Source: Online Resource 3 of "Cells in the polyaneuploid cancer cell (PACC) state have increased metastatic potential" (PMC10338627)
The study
The authors treat PC3 human prostate cancer cells with cisplatin (6 µM, 72 h) and keep the survivors for 10 days. These are in the "polyaneuploid cancer cell" (PACC) state: enlarged, non-dividing, with extra DNA. The authors test their motility, stiffness and deformability.

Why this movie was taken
Two stiffness measurements, made by different methods, did not agree, so deformability was examined directly. PACC-state cells were loaded into a collagen-coated PDMS microfluidic device, in which parallel channels (200 µm long, 10 µm high; device widths 3, 6, 10, 20 and 50 µm) join a seeding chamber to a second chamber. A 0-20% serum (FBS) gradient was applied across the channels. The caption concerns a 10 µm channel; which one is not marked. Single greyscale transmitted-light view, 10X objective, no fluorescent marker. The channels run vertically in the band near the top; most cells start below it. Frames every 30 min; stated duration varies (48 h in the caption, 24 or 36 h elsewhere); the file has 78 frames. No printed clock or scale bar.

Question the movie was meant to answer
How do PACC-state cells behave, in shape and position, at a 10 µm wide channel under a serum gradient?

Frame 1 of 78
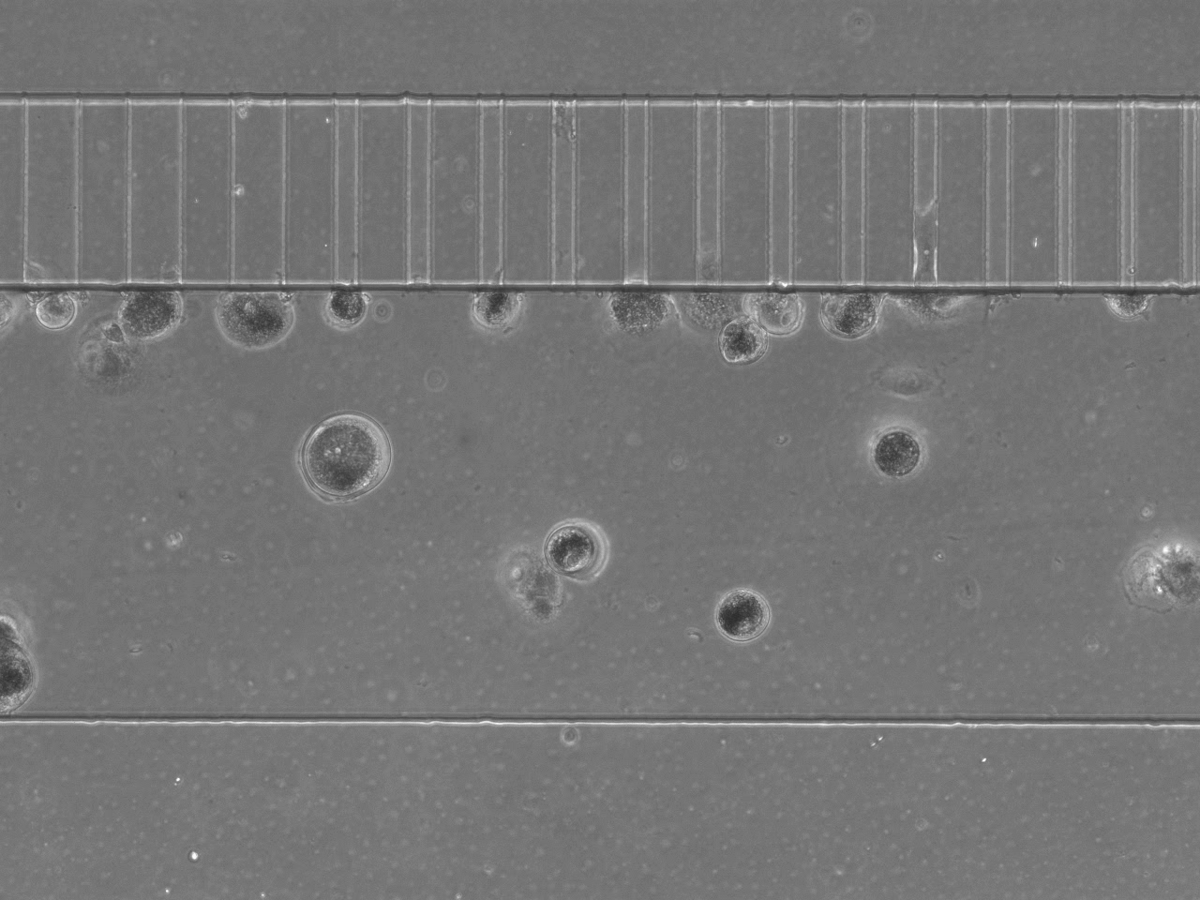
These are PC3 prostate cancer cells that survived cisplatin and entered the PACC state, in which cells stop dividing but keep growing and carry extra DNA. Taking the channels as 200 µm long, the rounded cells measure very roughly 40 to 90 µm across, so even the 10 µm channel height will force them to flatten. Width adds a second constraint: the frame seems to include roughly 50, 20 and, at one end of the row, 10 µm channels.

In other migrating cells, adhesion to collagen, actin protrusion and myosin contraction pull the body forward, and the nucleus, the largest and stiffest organelle, usually limits passage. An enlarged nucleus should make that harder, while a soft cortex or nucleus would make it easier. Serum, presumably richer beyond the channels, supplies the directional cue, so the test combines motility with deformability.

At this moment most cells are round, with dense granular bodies and bright rims, as expected of recently loaded cells that are still weakly attached. A few look flatter and have probably begun spreading on the collagen. Many already sit against the channel mouths, perhaps carried there by loading flow rather than chemotaxis. Faint, ruffled edges just inside some wider entrances, and a bright-edged form in one 20 µm channel, suggest early protrusion or entry, but no whole large body is clearly inside a channel.

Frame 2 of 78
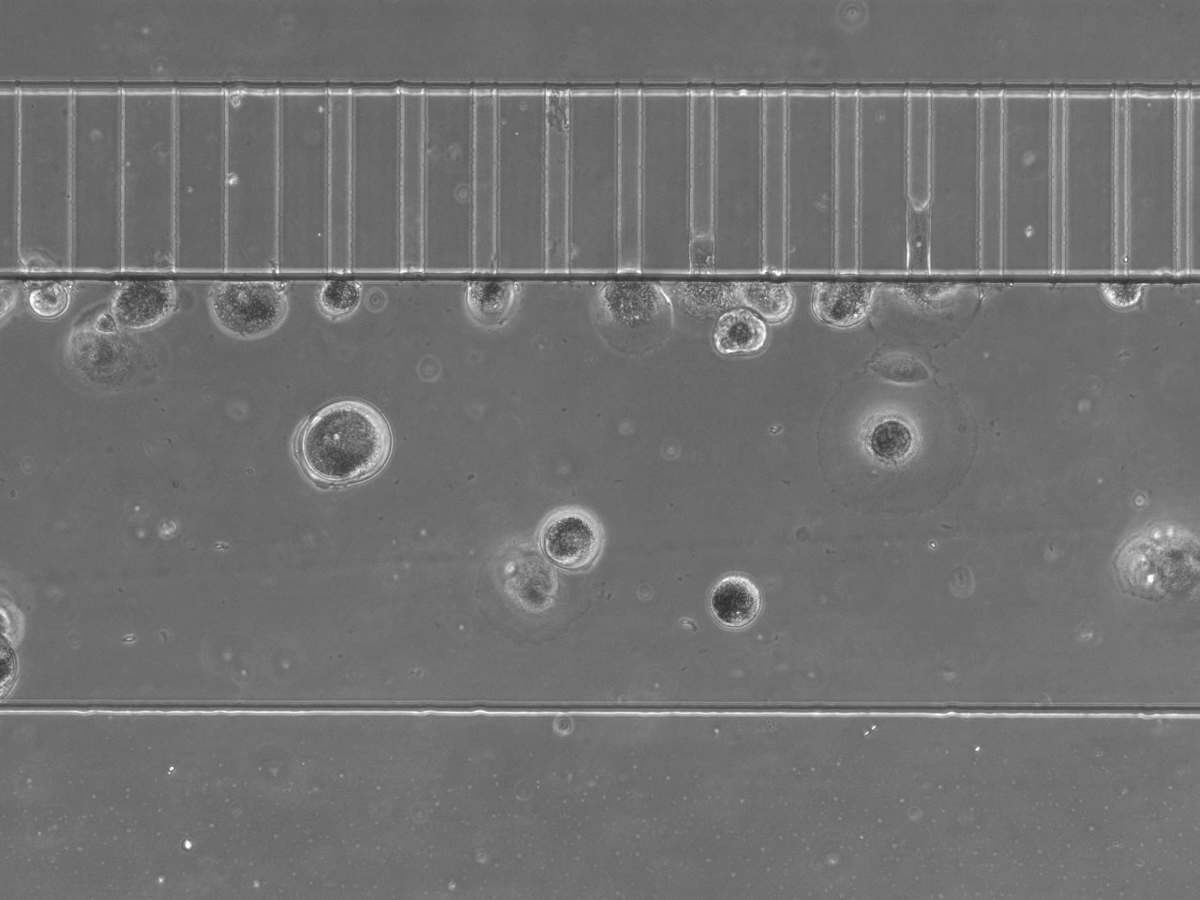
Several PACC-state cells now show broad, thin lamellae on the collagen. This probably reflects integrins engaging the matrix while Arp2/3-driven branched actin pushes the margin outward. One cell in the chamber has a nearly circular skirt roughly 180 µm across around a still-domed granular body, and a cell at a channel mouth has a similar skirt facing away from the channels. Spreading in all directions fits adhesion better than serum-guided polarisation so far. A focus change also makes thin edges easier to see, so how fast they grew is uncertain.

In the 20 µm channel, the cellular process fills the width but is already withdrawing. Its front slips back by about 8 µm, from roughly 80–95 to 75–85 µm in, and a bright granule inside moves back with it. The front is concave, with its edges lagging along the walls, as if adhesion there resists a contraction that draws the middle back. A shorter protrusion, roughly 45 µm long, occupies another channel. The thick bodies at the mouths, which probably hold the nuclei, have not followed. Other cells remain round, so attachment is uneven.

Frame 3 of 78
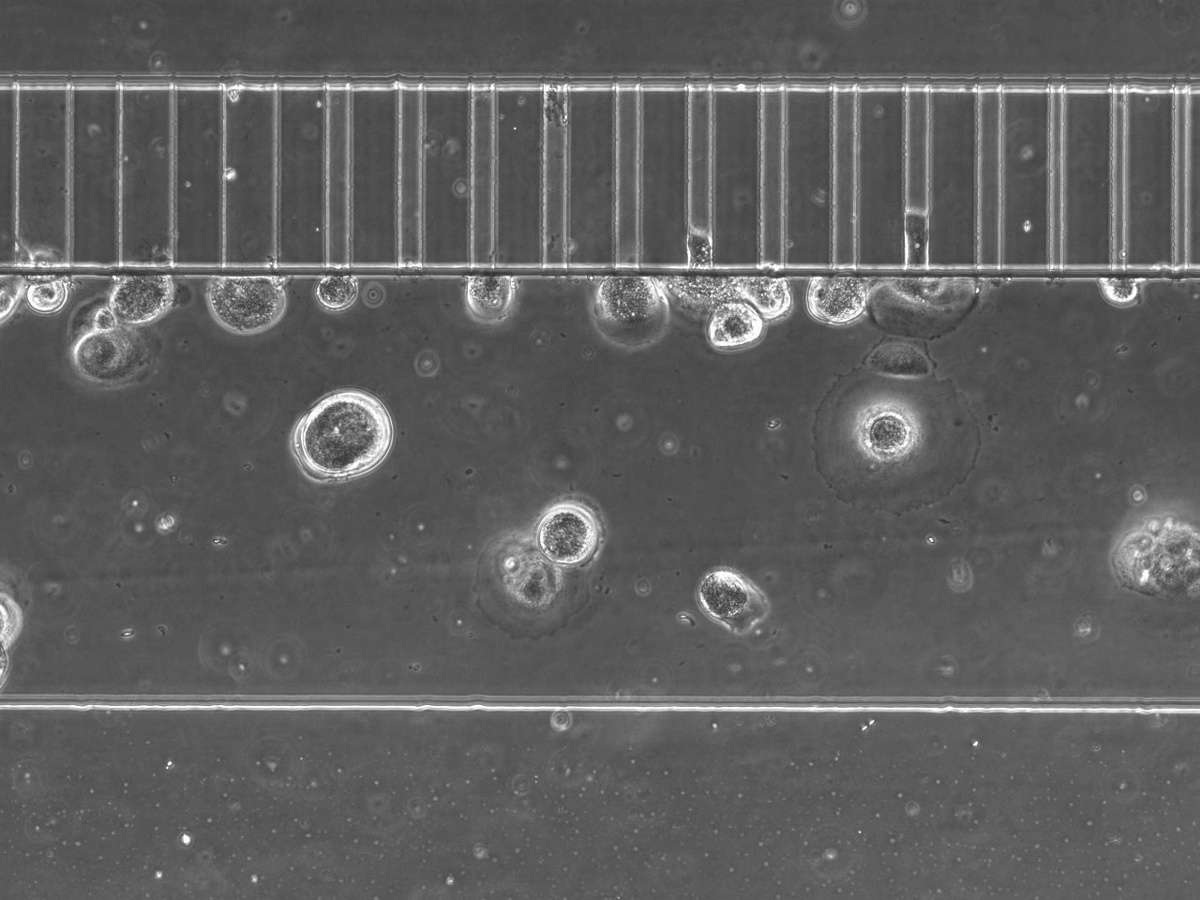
A previously round PACC-state cell in the open chamber has now broken symmetry. Its granular body is oval, and a thin, ruffled lamella has appeared on one side, so Rac-driven actin assembly has probably concentrated there. It points away from the channels, so this first polarity does not follow the expected serum direction, and the body has hardly moved.

The cells already spread have probably reached a temporary balance between edge protrusion and retraction. The largest skirt is still about 180 µm across, with a scalloped margin now easier to see as focus and contrast improve.

Inside the 20 µm channel, the withdrawal continues. The front is now nearly flat and lies roughly 65 µm in, about 15 µm further back than before, and the granule behind it retreats too, so the walls no longer hold the edges ahead of the middle. The shorter protrusion in the other channel keeps its length. Both mouth bodies remain outside, so these cells are probing the channels without yet moving their bulk through.

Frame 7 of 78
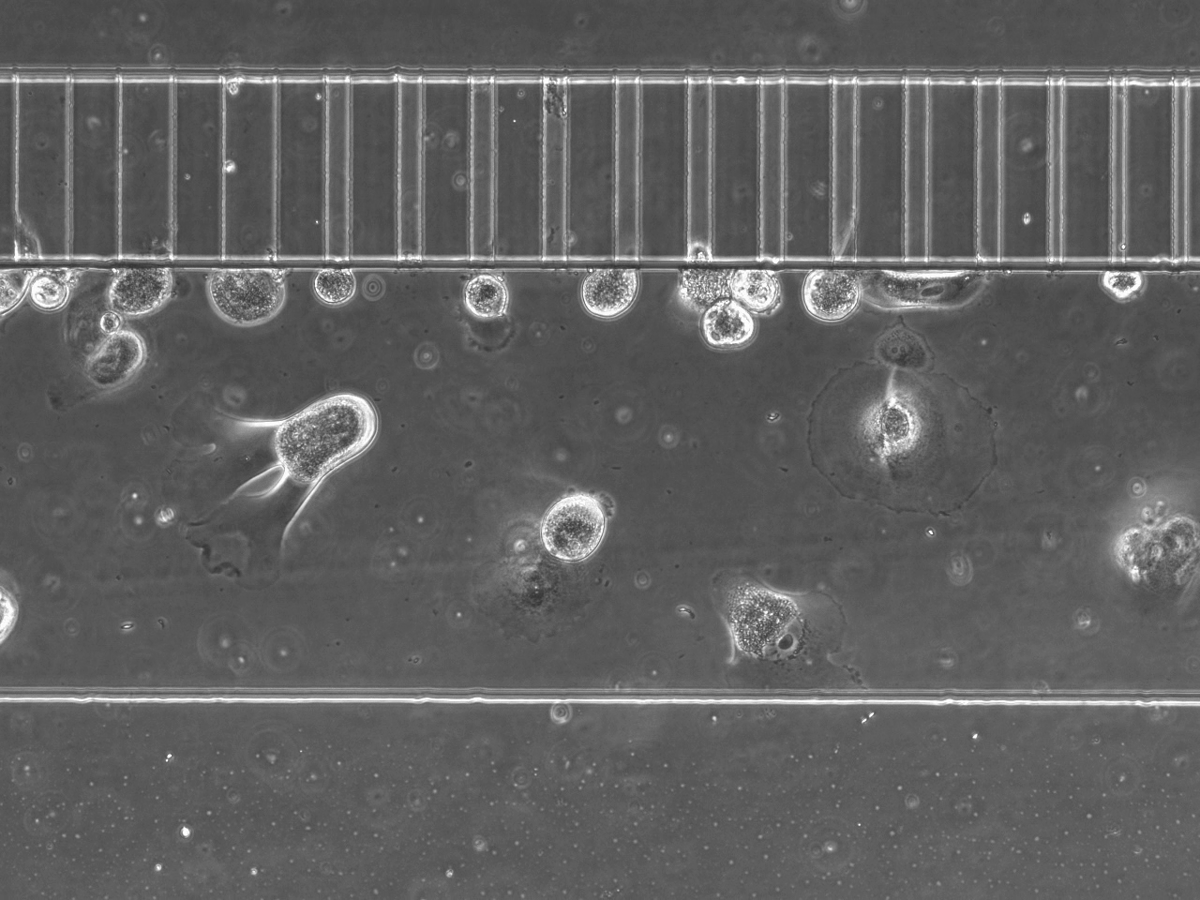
Over these two hours, PACC-state cells extend and withdraw protrusions, but none carries its bulk into a channel. The earlier 20 µm channel process collapses within about one frame, and its parent flattens along the mouth. The neighbouring shorter process shrinks more gradually. Collapse probably reflects weak adhesion overcome by actomyosin contraction, so it does not show that the body is too stiff to enter. New thin processes reach roughly 50 µm into another 20 µm channel and a 50 µm one, so probing continues.

In the chamber, one giant round cell bulges, extends a fan, then becomes bullet-shaped behind a ruffled front about 170 µm away. Straight bright edges suggest the lamella is under tension. Its body deforms readily but moves little, and it points away from the channels, again weakening a simple serum-guided reading.

The largest skirt has widened to about 200 µm, so spreading had not plateaued as I suggested. One mouth cell instead loses its skirt and rounds up.

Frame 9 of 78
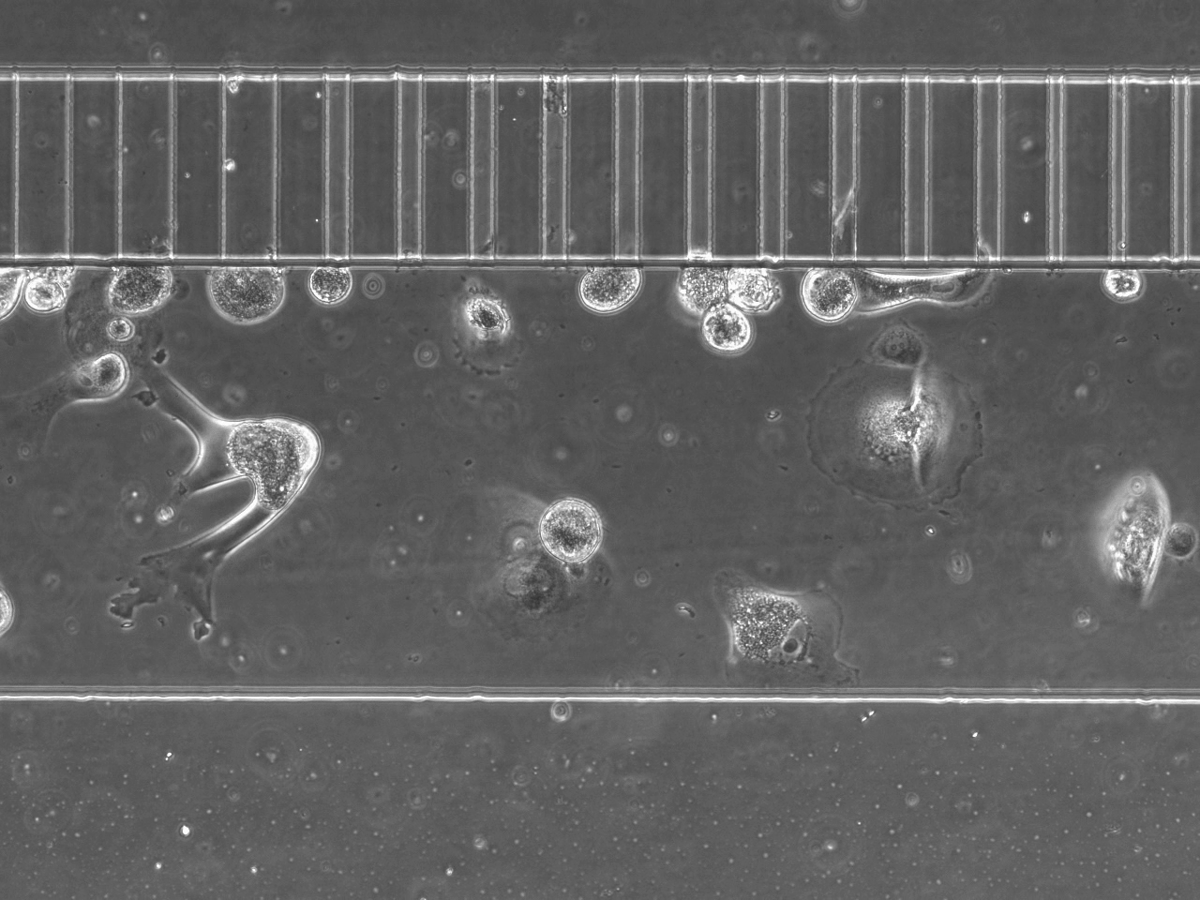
The giant chamber cell has now moved its bulk, correcting my earlier view that its body moves little. Its body and rear travel about 60 µm in an hour, behind the lamella, mostly parallel to the channel row. The lamella splits into arms with ruffled tips and smooth concave edges, suggesting a few adhesions holding against actomyosin tension while the membrane between them retracts. As the rear advances, the granular body bends into the arms' bases, so it is plainly deformable when unconfined. The serum gradient still does not obviously steer it.

At the channels, probing remains unequal. One process in a 20 µm channel advances from about 50 to 80 µm, while the one in the 50 µm channel withdraws. The cell flattened along the mouth starts a short process in another channel. No large body follows. One small mouth cell spreads and shifts roughly 25 µm away, so sitting at an entrance does not commit a cell to entering.

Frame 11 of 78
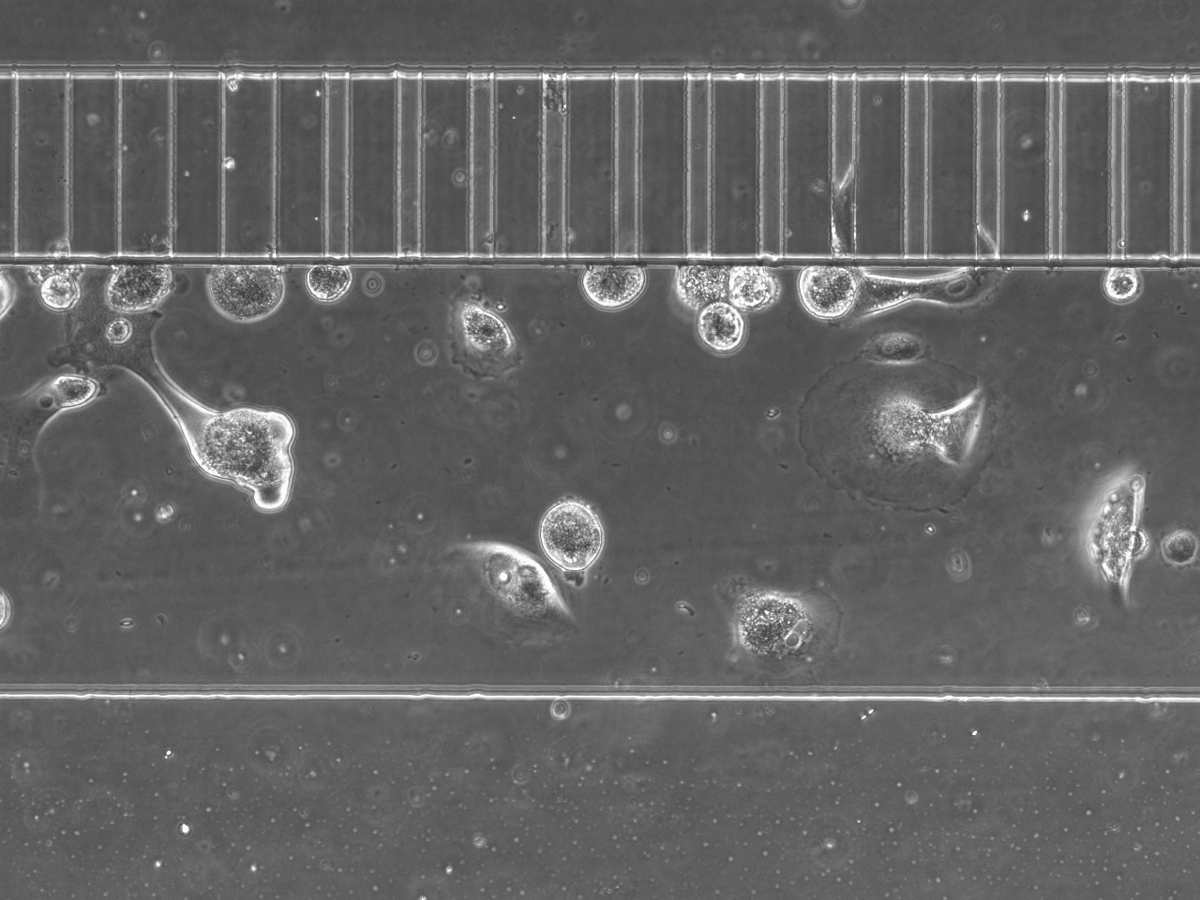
The giant PACC-state cell resolves a competition between its arms. The arms pointing away from the channels collapse first, one shortening by about 90 µm in half an hour, while the arm slanting toward the channel row survives and broadens into a lamella. Firmer adhesion there probably let actomyosin pull in the weaker arms and draw the body after it; the rear advances roughly 30 µm. The bent granular body rounds up again, and smooth lobes at the rear are probably retracted arm and cortical bulges. This weakens my earlier view that it ignores the serum, but one turn could be chance.

In the 20 µm channel, the leading process lengthens to about 100 µm, halfway through, and its neighbour grows to roughly 40 µm. The cell stretched along the mouths has thinned, so it may feed both processes and be pulled two ways. No large body enters. Elsewhere, two chamber cells draw in their lamellae, so spreading remains reversible.

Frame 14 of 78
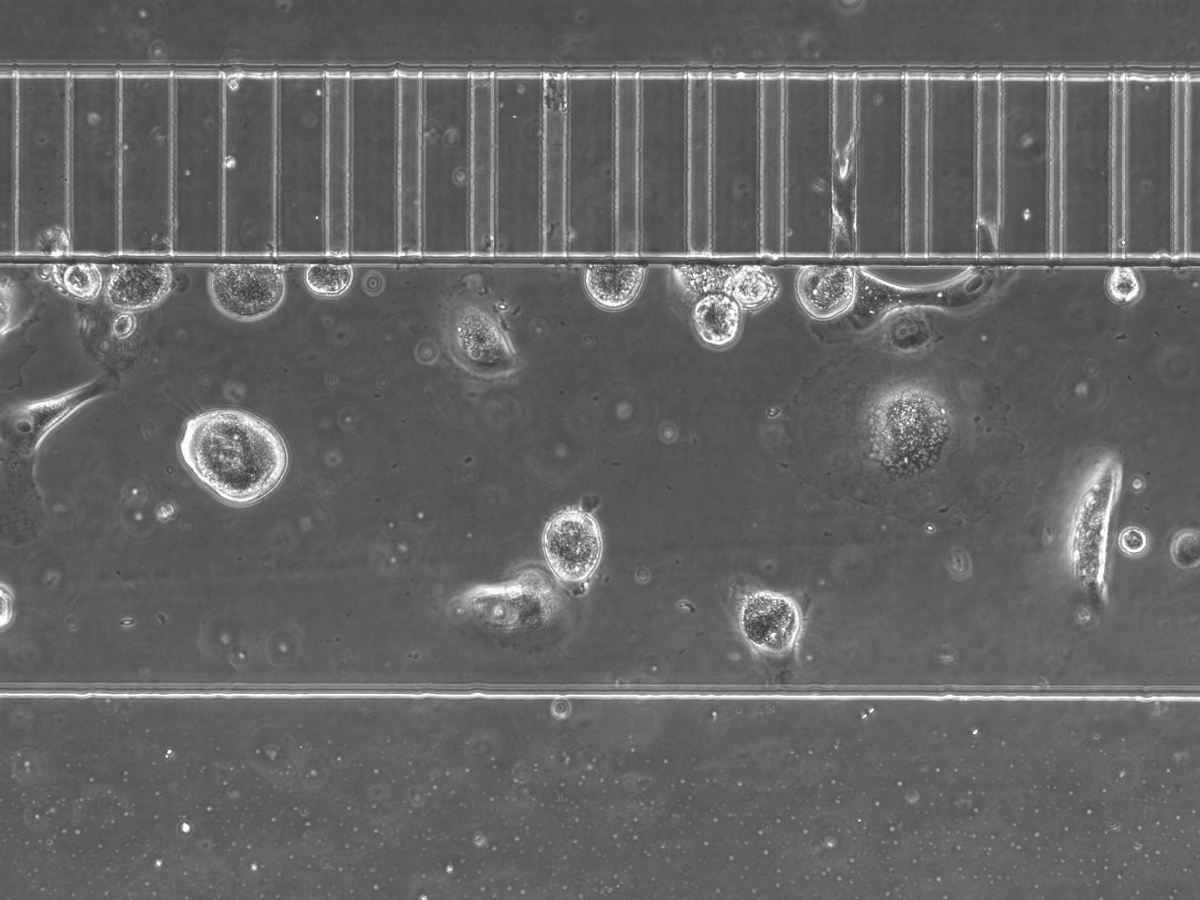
The giant PACC-state cell loses its polarity. Within half an hour its last arm collapses, and the body rounds into an oval about 100 µm across with almost no net shift. The surviving arm was therefore not firmly anchored, as I had suggested, and that turn toward the channels led nowhere. Adhesions probably failed under myosin tension; its smoother outline suggests the arm and lobes were absorbed into a contracted cortex.

The large skirted cell instead absorbs a thick fan: it narrows to a tongue, shortens and merges into the granular body, while the skirt stays attached. Contraction can thus be local or cell-wide.

In the 20 µm channel, the leading process reaches roughly 130–140 µm, with a pinched middle; its neighbour stays near 45 µm. The parent's edge between the mouths now bows sharply, supporting tension between the two anchors. A small rounded form appears just inside a 50 µm channel, perhaps a bleb or small cell. No large body enters.

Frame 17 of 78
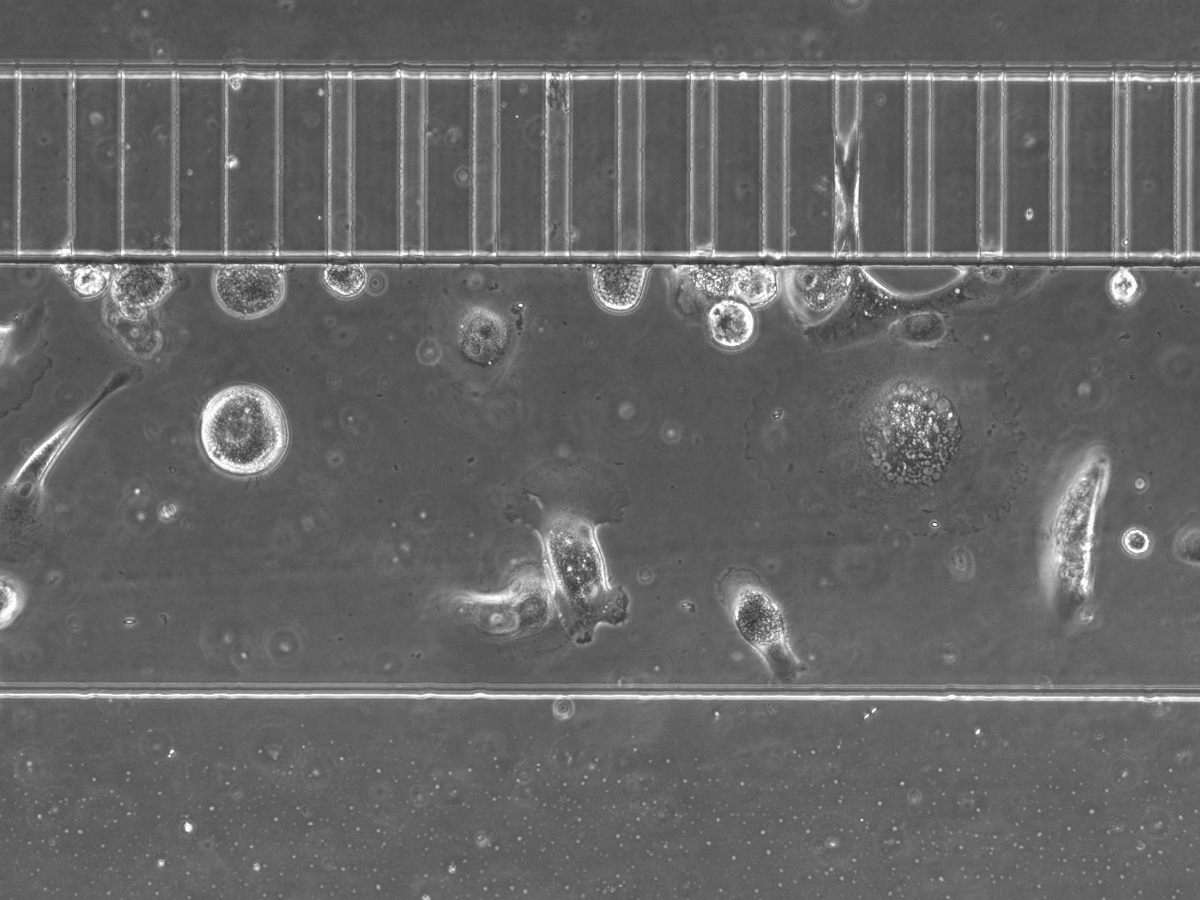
The PACC-state cells keep testing polarity, and holding it depends on anchorage. The giant cell bulges, then pushes a short fan toward the channel row, drawing itself into a teardrop, but loses it within half an hour and rounds to about 90 µm. The new front probably detached under cortical contraction before its adhesions matured. Two other chamber cells elongate with lamellae at both ends, one now with a broad fan facing the channels, so neither has settled on a front. A spindle cell instead moves its nucleus roughly 55–60 µm away from the channels, about half of that in the last half hour, stretching a still-anchored tail.

At the mouths, the second process collapses, while the leading 20 µm-channel process keeps advancing, from about 135 to 155 µm, and fills both walls behind its front. Its steady gain suggests that wall adhesion matures as it goes, unlike the neighbour that failed. Its probable parent has spread into the chamber and stays outside. The rounded form in the 50 µm channel has withdrawn to the entrance, so it was no committed entry. The skirted cell's granular body widens, consistent with further flattening.

